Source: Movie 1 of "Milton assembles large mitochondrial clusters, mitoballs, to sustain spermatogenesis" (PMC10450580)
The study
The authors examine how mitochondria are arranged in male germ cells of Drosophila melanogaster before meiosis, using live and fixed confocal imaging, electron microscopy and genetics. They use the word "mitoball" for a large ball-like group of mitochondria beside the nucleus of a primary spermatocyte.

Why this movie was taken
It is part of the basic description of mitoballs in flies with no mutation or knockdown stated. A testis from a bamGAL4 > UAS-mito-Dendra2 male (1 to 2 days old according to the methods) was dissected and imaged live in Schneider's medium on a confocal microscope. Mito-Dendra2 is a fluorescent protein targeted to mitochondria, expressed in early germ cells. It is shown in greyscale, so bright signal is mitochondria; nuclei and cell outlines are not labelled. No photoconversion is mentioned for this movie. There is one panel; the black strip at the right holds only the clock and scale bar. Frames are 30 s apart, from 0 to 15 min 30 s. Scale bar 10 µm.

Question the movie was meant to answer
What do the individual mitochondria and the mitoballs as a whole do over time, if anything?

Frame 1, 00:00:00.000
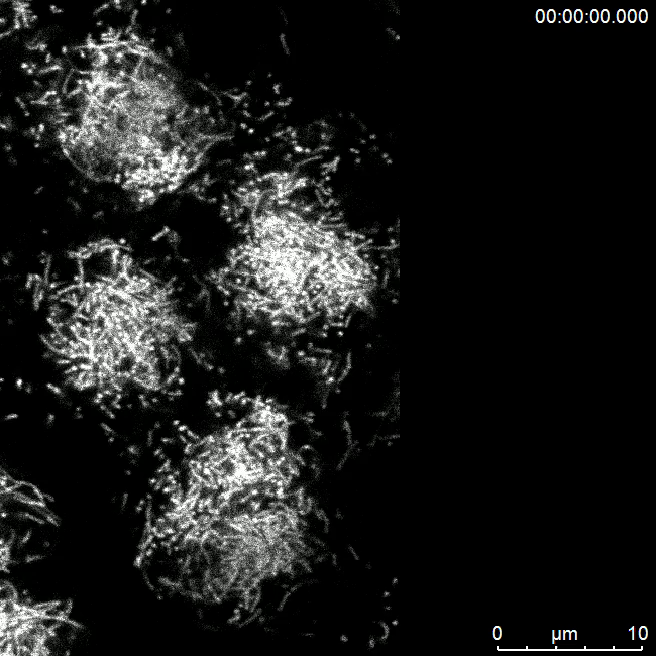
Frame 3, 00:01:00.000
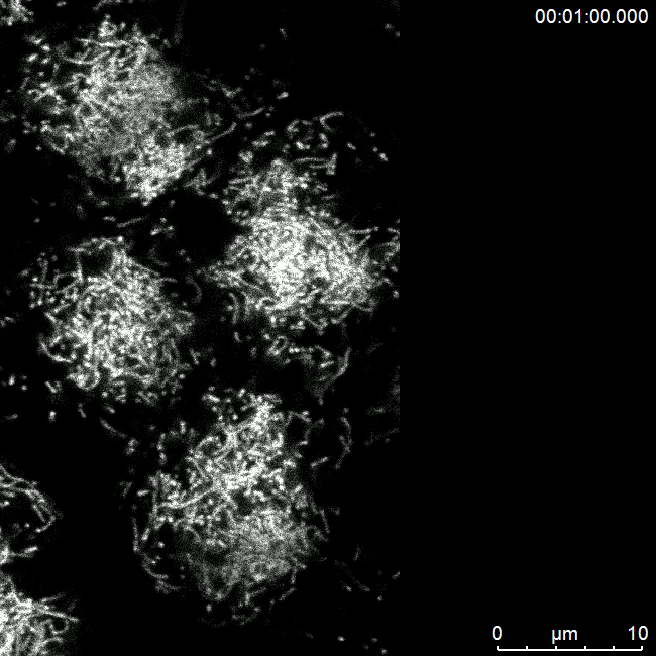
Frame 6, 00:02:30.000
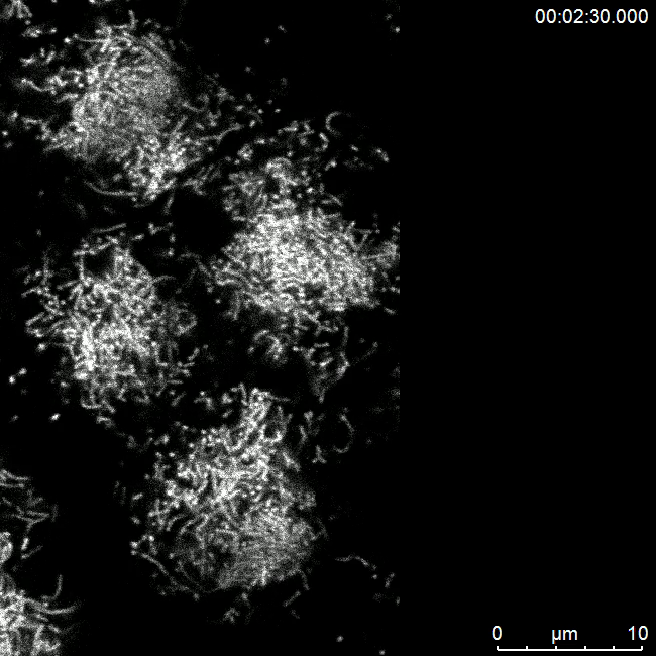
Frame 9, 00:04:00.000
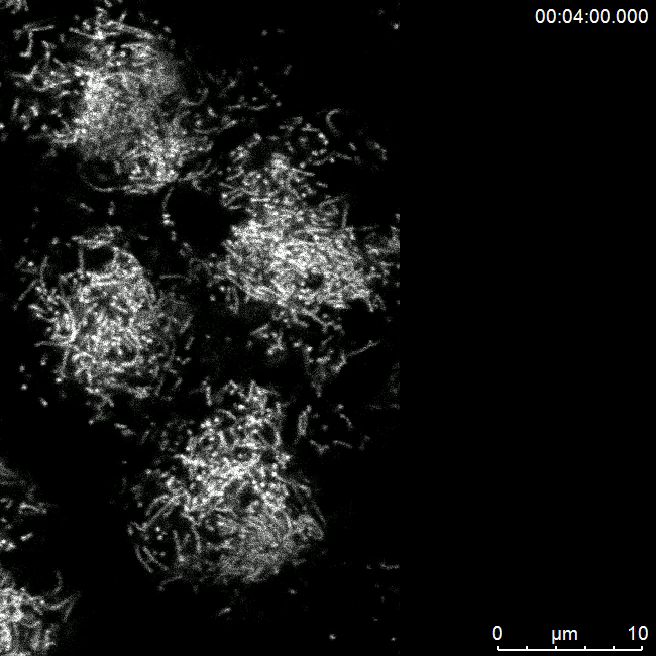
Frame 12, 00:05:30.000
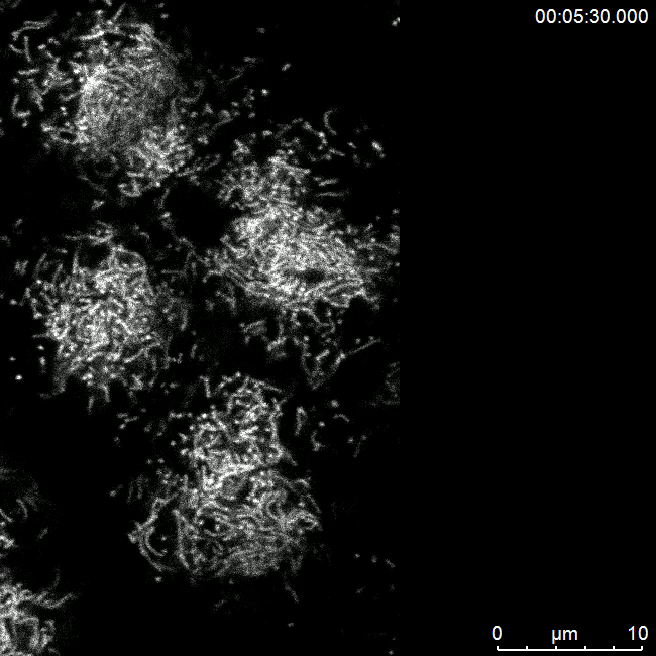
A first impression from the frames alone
Mitochondrial reshuffling slows over 15 minutes without any loss of mitoball cohesion. Seen: the internal pattern correlates over 30 s at about 0.25-0.4 at the start and 0.55-0.65 at the end (values from the notes), while mitoball number and rough size do not change. Noise from dimming should lower the correlation, so it does not explain the rise. Near-saturated dense regions in the early frames could depress the early values and need checking. Inference: the process moving mitochondria can fall away while the process holding them continues, which suggests that the two are separable. The cause could be falling ATP in excised tissue, light damage, cooling or real regulation across a cyst.

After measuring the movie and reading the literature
Mitochondria slow throughout the cells during imaging
In one 15-minute recording of a dissected fly testis, mitochondria in and around all four ball-like clusters gradually moved two to seven times more slowly, for an untested reason that is most likely stress from imaging or from the sealed slide.

What could not be tested comes first. The paper has one live movie of mitoballs; its other two are fixed. There is no lower light dose, oxygen or energy measurement, or depth stack. The slowing can be measured here; its cause cannot.

Mitochondria in Drosophila spermatocytes gather into a ball beside the nucleus and shuffle within it. The first reader saw the shuffling die down while the balls persist, and proposed that moving and holding are separable.

The slowing is real in 4 of 4 balls. After drift correction, the pattern kept over 30 s rises in each. Early frames lose in 30 s what late frames take 1.4 to 3.7 minutes to lose, a 2.8- to 7.4-fold slowing. Clipping late frames or dimming early ones does not change the values. The trend lies on both sides of a mid-movie jump. Settling of the sample in depth may contribute. It is an unlikely main cause, because many structures outside the balls already hold still early and displacement within the plane also falls.

Mitochondria outside the balls slow too, in 4 of 4 zones, by 2.0- to 4.1-fold. The change is therefore not confined to mitoballs. It is not uniform either: one ball slows much more than its surroundings, and two slow slightly less. The slowing accompanies a 46% loss of fluorescence, in tissue in a little medium with the slide sealed by nail polish. Oxidants and mild respiratory inhibition slow or stop mitochondria in other cells. Preparation or imaging stress is the likeliest cause, but this is inference. The paper's own series shows relocation continuing over 100 minutes, which counts against an inevitable arrest.

Persistence of the balls does not establish a separate holding process. At the late measured motion, unconfined mitochondria would spread only about 0.3 to 0.6 µm in 7.5 minutes, much less than the ball's size. A pile that nearly stops moving stays a pile. During faster early motion some holding may be needed: if paths at the published speed stayed straight for 30 s, mitochondria could spread several micrometres. That would be holding during movement, not holding after it.

The paper gives one average speed, about 30 nm/s, and plots nothing against time. The useful lesson is a caution that such averages may depend on when they were taken. Less light, delayed imaging, an oxygenated chamber and an arrest lasting hours would be the deciding tests.

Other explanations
1. Axial settling that decorrelates early frames: about 12% as main cause, plausible minor contributor. For: lateral drift is larger early; coarse envelope correlation rises 0.984 to 0.993. Against: the 0.6 um lateral jump hardly lowers local NCC (0.61 v 0.62 and 0.67 in neighbours); 10% of outside patches already match at >=0.89 early; in-plane displacement falls in 4 of 4 cores. A direct test needs a z-stack and cannot be run. 
2. Recovery from a transient high-motility state after dissection, handling or first light: about 10%. For: the curve flattens late. Against: nothing specific; untested. 
3. Genuine cyst-wide regulation: about 5%. Against: the stage lasts at least 8 h, so a change coinciding with recording would be a coincidence. 
4. Cooling on the stage: about 5%. Dissection was already at room temperature; no temperature record. 
5. Saturation, bleaching or compression artefact: about 3%. Against: checks. Residual pixel-scale correlation between frames does rise from about 0.01 to 0.035, too small to make the trend and expected if structure moves less.

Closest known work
PMC3407799 (opened), nearest in time course: peroxide inhibits mitochondrial axonal transport, obvious at 9 min, events halved at about 16 min. Same kind of decline; differs in rat neurons and added oxidant. 
PMC12857616 (opened): antimycin A arrests mitochondria in neurons and fibroblasts through AMPK, TRAK1 and actin, probably not through lack of ATP. Same adaptor family; drug-treated mammalian cells, no mitoball. 
PMC10450580 (source, opened): same movie; averaged motion, no decline. 
PMC12925548 (opened): fly oenocyte explants, warns of mitoGFP bleaching and waits 12 min for tissue to stabilise; no motility decline in passages read. 
PMC8718804, PMC7576353, PMC4128758 (abstracts only): light effects on cell motility, explant drift, embryo phototoxicity. 
Left as new: only that this decline occurs in spermatocyte mitochondria in this movie.

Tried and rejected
Unregistered correlation: lowered early by drift. Saturation, display scaling, bleaching noise: simulated, do not make the trend. Copied compression blocks: none to speak of. Sharpness change: no consistent trend across balls. Single step at frames 15-16: trend lies on both sides. Mitoball-only slowing: rejected by 4 of 4 outside zones. Equal slowing inside and outside: also rejected per ball, since R differs strongly. Fixed movies as time controls: unusable. Literature searches found no report of declining mitoball motility.

